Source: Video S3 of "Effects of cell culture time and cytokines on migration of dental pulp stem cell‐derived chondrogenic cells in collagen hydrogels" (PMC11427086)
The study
The authors turn human dental pulp stem cells into chondrogenic (cartilage-like) cells in pellets, dissociate them, and track them by time-lapse in collagen gels or on culture dishes, testing culture time, substrate and cytokines.

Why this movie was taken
It belongs to a comparison of cells inside a type II collagen hydrogel (5 mg/mL) with cells on a stiff dish coated with type II collagen. Cells were filmed after 1 day of culture, without cytokines. Single grey-scale panel; no fluorescent marker is mentioned. The blue dot and line are the tracked cell's position and path. The stated interval is 5 min over 3 h; this file has 36 frames. No clock or scale bar is printed.

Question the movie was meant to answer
How do the cell's position and shape, including any extensions, change over time in the gel?

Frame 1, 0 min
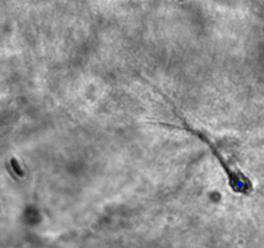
A chondrogenic cell derived from dental pulp stem cells sits in a soft mesh of type II collagen, the main fibrillar collagen of cartilage, one day after culture began. In other mesenchymal cells in 3D collagen, actin polymerisation and microtubules push slender processes between the fibrils, collagen-binding integrins anchor them, and actomyosin tension pulls on the anchors. The soma and nucleus, the bulkiest parts, move forward only if the anchors hold and the pores are wide enough or are opened by force or proteases. The movie asks whether such extensions carry this cell through the gel over three hours.

At the start the cell is already strongly polarised. Its compact, rounded soma, carrying the tracking dot, gives off one dominant process several soma lengths long, which thickens locally partway along and then forks into two tapering branches. Such a fork suggests the cell is probing two routes through the fibrils, and the thickening may be cytoplasm or organelles in the process. The rounded soma suggests that adhesion is concentrated along the process, though neither adhesions nor fibrils are labelled. The farther branch fades, perhaps because it leaves the focal plane, so its true length is uncertain. One frame cannot tell whether the process is a leading protrusion or a trailing tail; the soma's later path will test this.

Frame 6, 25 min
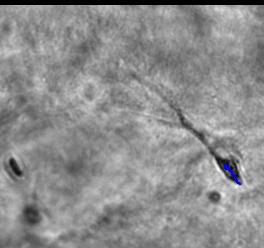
The soma is being drawn into the base of its forked process, which identifies that process as the leading protrusion rather than a tail. It first stretches along the process axis (5–10 min), then broadens at the front and tapers to a pointed rear by 15–20 min, changing little by 25 min. The front leads at first, but the rear has nearly caught up by 15–25 min: both ends shift by somewhat less than one soma width. The fork itself barely moves, so the unbranched stretch between soma and fork shortens. This fits an anchored process with actomyosin pulling the cell body forward, and the brief stretch suggests some hold at the rear or a tight pore; pushing from the rear is also possible. The track's jump between 15 and 20 min exaggerates the speed, because the dot had lagged at the rear while the soma was already advancing.

Meanwhile the branch more in line with the soma thickens near the fork, as the other becomes thin and faint. The cell may be committing cytoplasm to one route, although a focus change could contribute.

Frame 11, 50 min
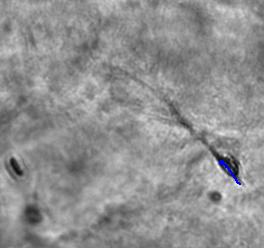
The cell has mostly stalled, holding its soma at the base of the leading process instead of continuing the earlier advance. The soma's front barely moves, and its pointed rear is at most drawn in slightly, making the body a little more compact by 50 min. The track's step forward at about 40 min mainly reflects the dot shifting to the soma's front edge, so it should not be read as a burst of migration. The pause fits a bulky soma and nucleus held up at a narrow pore while tension or new adhesions build ahead. Weaker actomyosin pulling is equally possible.

The process persists but keeps remodelling. Cytoplasm remains thick around the fork and into the branch in line with the soma, while the side branch is faint by 50 min. This modestly supports the idea that the cell favours one route. The in-line branch's far end fades and returns, so focus changes prevent any claim that it is growing.

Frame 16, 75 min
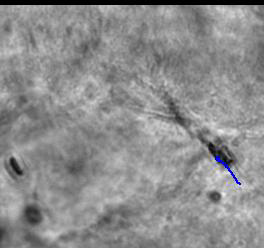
The cell resumes its advance, drawing its soma farther into the leading process while the fork itself begins to creep forward. The front of the soma pushes into the process first, mainly by 60 min. The rear follows mostly after 65 min and leaves the body blunter and more irregular by 75 min. Front first, rear later fits a body pulled by actomyosin from anchors ahead, with rear adhesions then releasing or the bulky soma clearing a tight pore. Neither force nor nucleus is visible, so the mechanism is inferred. The tracking dot hardly advances and now lies beside the soma, so the track understates this movement.

Ahead, the point where the two branches meet, steady until about 50 min, moves outward by roughly half a soma width by 75 min. The branches may be fusing from their base outward as cytoplasm fills the crotch, or the junction may be sliding through the gel. The in-line branch keeps its thick base, but its long tip gives way to several faint strands, while the side branch becomes clearer again. These strands may be fine protrusions or collagen fibrils aligned by traction, and focus may contribute. The side branch's return weakens my earlier suggestion that the cell was committing to one route.

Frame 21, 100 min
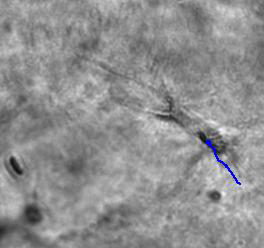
The cell draws its soma a further half to two-thirds of a soma width into the process and appears to redistribute cytoplasm ahead. Front and rear both advance, most strongly by 80 min, then creep on, leaving a broader, granular body. They now move by similar amounts, so this stretch does not clearly repeat the front-first, rear-later order, although steady pulling from ahead would still explain it. The track's step at 100 min again mostly reflects the dot moving toward the soma's front.

From about 80–85 min the stretch between soma and fork widens into a broad, pale band, probably cytoplasm spreading or flowing forward, and the fork moves outward a little more. The side branch thickens at its base. At the base of the in-line branch a thick stub turns about 30° away from that branch's earlier line, on the side opposite the side branch, which suggests a new branch starting there. The in-line route itself is not lost: a long, fine strand, clear by 90 min, lies almost exactly where the in-line branch ran at 20–50 min. It is probably the old branch thinned or back in focus, though a fibril pulled into line along the same course is possible.

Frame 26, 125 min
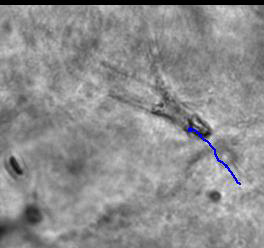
The cell finally draws its rear in: the soma's trailing edge moves farther than its front, leaving the body shorter and sharply outlined. The rear closes up mainly by 115 min, then the whole soma advances steadily through 125 min. This fits rear adhesions releasing, or the bulk of the soma clearing a tight pore, under continued actomyosin pull. The track and the soma's outline now agree, so this is real migration. The pale, dark-rimmed oval in the soma may be the nucleus, but focus could also create it.

Ahead, the cell spreads cytoplasm into the fork, which shifts outward again, and granular material fills its crotch by 120–125 min. The stub grows into a broad, granular new branch by 110–125 min, keeping its heading well away from the old in-line route, where the fine strand persists. The side branch clears into a long, straight process along the line that its faint outer part already followed earlier. The cell thus holds three routes at once, a new one and two old ones, probably with anchors along each.

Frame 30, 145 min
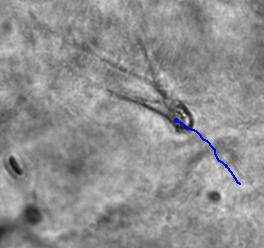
The cell hauls its soma up to the fork, in its most sustained advance since the rear came free. The trailing edge moves in at every step, and by 145 min the body has covered most of its own length. The tracked point is slow at 130–135 min and speeds up clearly only in the last 5 min. Because the crotch of the fork hardly moves over these 20 min, the broad stretch ahead of the soma is used up and the branches now arise almost directly from a rounder body with a smooth rear. This fits actomyosin pulling against anchors along the branches after the rear released or a tight pore was cleared.

The branches look increasingly taut: the side branch becomes a dark, straight line with its tip nearly fixed, while the new branch narrows and loses its granular look. By 140–145 min the long, fine strand visibly joins the base of the new branch, so the two share one stem from the fork. This favours a cell protrusion, the remnant of the old in-line branch, although a fibril pulled into line remains possible. The soma's pale oval breaks into bright spots, weakening my nucleus suggestion.

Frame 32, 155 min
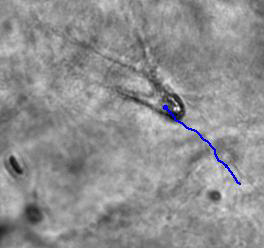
The cell keeps hauling its soma forward at a steady pace, now carrying it into the fork rather than merely up to it. The soma stretches and narrows at 150 min, then its rear closes up by 155 min and the body is compact again. Such brief elongation and recoil fits a body pulled from ahead, perhaps through a tight gap, although focus could alter its outline.

The crotch, nearly fixed since about 125 min, shifts slightly forward and by 155 min has a smooth, concave edge, as expected of a thin web of cytoplasm held under tension between anchored branches. The stem shared by the new branch and the fine strand thickens and becomes granular near the soma, probably as cytoplasm enters it, and the strand remains continuous with it, further favouring a protrusion. The side branch's far end fades while its remainder broadens, so it may be starting to retract. The path also bends toward the shared stem, but the cell still holds all three processes, so commitment is uncertain.

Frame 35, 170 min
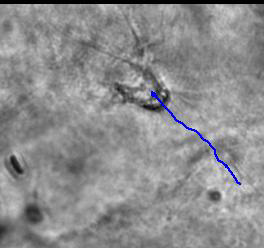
The cell now spreads its soma into the fork, turning a compact body drawn forward into a broader wedge stretched between the side branch and the shared stem. Its rear keeps closing in throughout, while the bright-spotted, rounded part shrinks and pale cytoplasm with a dark lower rim extends toward the side branch. The tracked point advances until 165 min and then slips back slightly, although the rear is still moving, so this is not a true halt. Continued pull from anchors on both arms would explain this spreading, but a change in focus could exaggerate the flattening.

The side branch shortens mainly because the body moves into it. Its thick end stays nearly in place and becomes ragged, weakening my suggestion that it was retracting. The shared stem stays thick and by 165–170 min bends into the fine strand on the old in-line route, as a cell process would. The new branch, in contrast, frays into crossing strands at its base and looks set apart from the stem, so it may be losing its place as a route, though focus could hide the link. Thin lines fanning from the rear of the soma become clearer by 165–170 min; they may be retraction fibres or collagen drawn taut by the cell.

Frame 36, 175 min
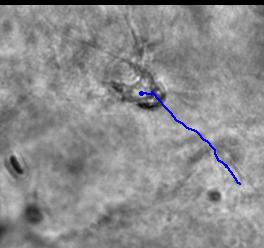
The cell keeps spreading into its fork, its body now filling much of the space between the side branch and the stem. A faint rounded contour ahead of it bridges the two, perhaps the edge of a thin cytoplasmic sheet. Parts of that contour have surfaced in the same place since about 160 min, so it is not a fresh advance; an out-of-focus gel feature is equally possible. The smooth rear and dark lower rim of the soma follow by a modest step, while the thick end of the side branch stays nearly in place, as expected if anchors on both arms still hold.

The track turns sharply toward the side branch, against the bend toward the stem noted at 155 min. Because the dot moves farther than the rear, some of this turn is probably re-placement within a widening body. The stem remains broad and runs on into the fine strand of the old in-line route, while the new branch stays frayed, so the cell has not visibly chosen between its two old routes by this last frame. Over the whole movie, its extensions lead and the soma follows in pulses.

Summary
A pellet-derived chondrogenic cell in type II collagen extends long processes, and its soma follows them. In other mesenchymal cells, actin and microtubules extend such processes, integrins anchor them, and actomyosin pulls the body forward; none of these molecules is labelled here.

At 0 min the round soma carries one forked leading process. By 25 min it is drawn into the base of that process. It stalls until about 50 min, then resumes. The front leads at 50–75 min, and afterwards front and rear advance together. By 115 min the rear closes up, and by 125 min the soma reaches the original fork site. The fork, fixed until about 50 min, has meanwhile moved ahead by about one and a half soma widths, and a third branch has grown from it (85–125 min). From about 140 min the soma moves faster: compared with 65–125 min, the tracked point roughly doubles its speed and the rear edge is about 1.7 times as fast, so dot placement alone cannot explain it. The soma enters the fork by 155 min and spreads between its arms by 175 min. Pulling against anchored branches, with slow release of the rear or of the soma from a tight pore, fits best.

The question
The movie answers clearly for this one cell's position and general shape, but only partly for its extensions. The tracked point advances roughly six starting soma widths in 175 min along a fairly straight path, fastest after 140 min (compare 0, 50, 125, 140 and 175 min). The soma changes from round to tapered (50 min), to compact again (125–155 min), then to a broad wedge (175 min). The side branch and the in-line route persist, the latter partly as a fine strand, while a new branch appears and later frays. Fading tips prevent reliable measurements of length, and some track steps before 105 min reflect dot placement. One cell, without scale or z-stack, cannot show an effect of gel against dish, and the source's labelling is inconsistent.

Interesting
The soma retraces its early process: the track to 125 min follows the line the process occupied at 0 min. The process may mark or open a path, or an existing collagen track may guide both. I am confident of the overlap, not the cause. Imaging fibrils by reflection, or cutting the process with a laser, would test this.

The fork moves outward while its two older arms keep nearly the same lines: the side branch at 125 min continues the course of its faint earlier part, and the fine strand at 100–110 min overlies the in-line branch of 20–50 min. The cell may zip its arms together from the base, filling the crotch with cytoplasm, rather than replace them. I am fairly sure of the overlap and unsure of the mechanism. Membrane-labelled 3D imaging with an adhesion marker, plus fibril imaging, would separate protrusions from taut collagen.

The acceleration comes only some 20–25 min after rear closure (115 min) and begins as the soma reaches the shifted fork. Rear release alone therefore explains it poorly; passage of the nucleus or shorter, tauter arms are alternatives. In fibrosarcoma cells, deformation and recoil of the nucleus in confining pores accompany bursts of speed (PMC6627020). The timing is clear, but the cause is a guess from one cell. Labelling nucleus and adhesions, measuring gel traction, and mildly inhibiting myosin or proteases would test it.

